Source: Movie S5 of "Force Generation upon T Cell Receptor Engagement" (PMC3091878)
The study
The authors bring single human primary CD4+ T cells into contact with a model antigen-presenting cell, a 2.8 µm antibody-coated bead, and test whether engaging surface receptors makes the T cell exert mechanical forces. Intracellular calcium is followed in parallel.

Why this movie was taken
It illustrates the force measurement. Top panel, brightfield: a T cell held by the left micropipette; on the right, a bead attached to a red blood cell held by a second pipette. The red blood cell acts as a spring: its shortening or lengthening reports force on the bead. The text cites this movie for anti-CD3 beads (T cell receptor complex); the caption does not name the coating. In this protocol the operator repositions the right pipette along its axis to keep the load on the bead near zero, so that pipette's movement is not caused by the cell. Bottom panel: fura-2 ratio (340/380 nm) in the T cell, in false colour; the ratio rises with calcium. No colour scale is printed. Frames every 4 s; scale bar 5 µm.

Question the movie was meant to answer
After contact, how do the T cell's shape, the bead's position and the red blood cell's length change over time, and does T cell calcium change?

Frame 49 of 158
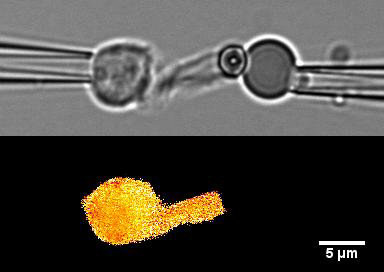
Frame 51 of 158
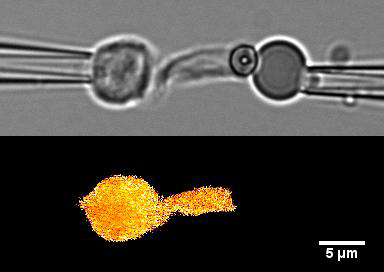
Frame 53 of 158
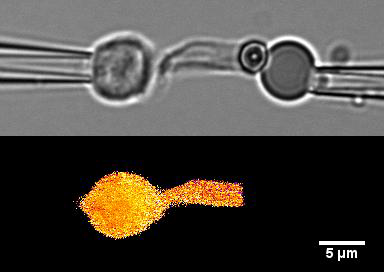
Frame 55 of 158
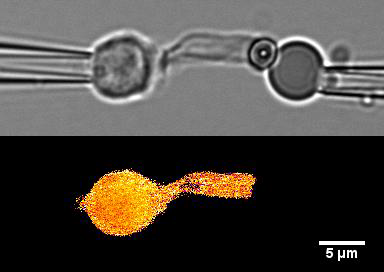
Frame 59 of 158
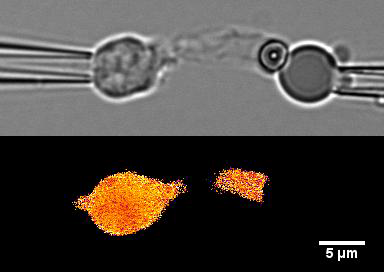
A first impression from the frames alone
The arm seems to lengthen at its base: a thick outer segment of near-constant length is carried outward while the base thins and elongates. During the fastest extension the outer dye-filled column stays about as wide as the bead and roughly 6 µm long, shortening only slightly, while it travels outward. The added body-to-bead distance appears almost entirely as a longer, thinner base. My notes credited actin polymerisation at the tip, which should instead lengthen the column at the bead. Up to about frame 55 the red blood cell is slightly compressed, so the pipette is not simply stretching the base. Inference: new structure is inserted, or material unfolds or slides, near the body, and a preassembled outer segment is pushed out. This would also explain why extension dies when the base empties.

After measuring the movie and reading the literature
T cell arm's texture does not follow bead
As a T cell pushes a bead away on a long arm, visible detail in most of the arm stays put or drifts back towards the cell instead of riding out with the bead, seen in two cells clearly and in a third in part, which argues against the arm being pushed out from its base.

What cannot be settled here comes first: no bleach mark or labelled speckle exists in these movies, so where the arm grows is inferred from unlabelled texture in three cells, one of them mixed.

The first reader proposed that the arm grows from its base: a bead-wide outer block of near-constant length is pushed outward while the base thins. This predicts that outer-arm structure travels with the bead.

The setting is as described. The bead moves fastest in frames 49-56 and the red cell is shortened by 0.5-1.0 µm through frame 57, so the pipette is not simply drawing the arm out. A dye block does become separated from the body by a gap.

The geometry is otherwise. Over frames 50-54 the thick dye column grows from 5.2 to 7.2 µm, taking up about 18 of 22 px of tip advance. It then shrinks to about 4 µm by frame 59 because its inner edge overtakes the bead's motion. In brightfield the arm stays nearly uniform in width through frame 56, while dye drops out in mid-arm. The thin base is largely dye falling below the display mask, by focus or thinning in depth.

Texture motion is the most direct test available. In frames 49-58, 46 of 49 overlapping windows stay put or move bodyward and one moves with the bead; bead and synthetic controls are recovered. In frames 57-60 texture near the bead moves back about 4 px per 4 s, roughly 0.1 µm/s, on 9 windows, and kymograph streaks slant back from the bead edge. In S3 no window follows the bead in frames 24-44. In S4 more than 90% of near-bead windows agree in frames 66-95, but after frame 96 35-55% move with the bead.

So a preformed rod pushed from the base is unlikely in S5 and S3; S4 late in growth leaves room for some outward carriage. Addition near the bead is the best account (0.6), not a demonstration. Fixed cells show actin up to the bead and LifeAct brightens early at the tip, but later is densest at the base. Texture may be membrane or cortex rather than the load-bearing core, and frames 49-53 include an upward swing.

The paper measures arms by bead position and, in the text searched, does not say where they lengthen. Retrograde actin flow is known in flat T cell synapses; bodyward texture in a free pushing arm would be a new case of that kind.

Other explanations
1. Base insertion with a preassembled outer segment pushed out (first reader). For: dye-block appearance; S6 actin densest at the base from frame 22; S4 windows near the bead after frame 96 move with it in 35-55%. Against: 1 of 49 S5 windows co-moves, 0 in S3 frames 24-44; thick column lengthens in frames 50-54. 0.1 as main mechanism. 2. Uniform stretch or unfolding. For: would thin the arm and dim the dye. Against: texture should move outward in proportion to distance from the body, and it does not; red cell compressed to about frame 59. 0.08. 3. Surface only: membrane ruffles or cortex flow back while an unseen core grows elsewhere. For: brightfield contrast is mostly edges, and mottling appears after frame 57. Against: nothing in hand; untested. 0.22. 4. Dye gap from thresholding, focus or flattening rather than a narrow base. For: brightfield arm spans the gap; bead ring pattern changes. Against: contrast falls in both panels, so real loss of volume there is possible. About 0.85, compatible with the main explanation.

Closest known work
PMC3091878 (source, read): actin-dependent arm with dense F-actin tube; does not locate growth or report flow. PMC4956410 (opened at passages), the nearest known: rapid retrograde actin flow in T cell synapse lamellipodia on anti-CD3 surfaces, including primary human CD4 T lymphoblasts; same receptor and direction, but labelled actin in a flat adherent synapse. What is left as new: unlabelled arm texture moving bodyward in a free arm that pushes a bead, with actin not shown. PMC3029235 (opened, keywords gave no match; abstract): neutrophils protrude under zymosan, a model; no flow data seen. Not opened, abstract openings only: PMC2912367 (centripetal actin flow in restricted synapses), PMC6689027 (filopodia growing under bead pulling).

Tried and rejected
Arm length from dye width alone: the mask drops out where brightfield still shows an arm. Brightfield envelope after frame 57: contrast too low. Tracking over 2-3 frames from frames 56-58: mostly NCC 0.4-0.7, both signs, not used for or against. S6 actin levels: false colour gives order only and cannot separate assembly from transport. S4 windows near the bead after frame 96: mixed; bead halo is possible but not shown, so counted against. S3 frames 45-54: bead steps too small to separate co-movement from rest. S2 and S8 not measured.

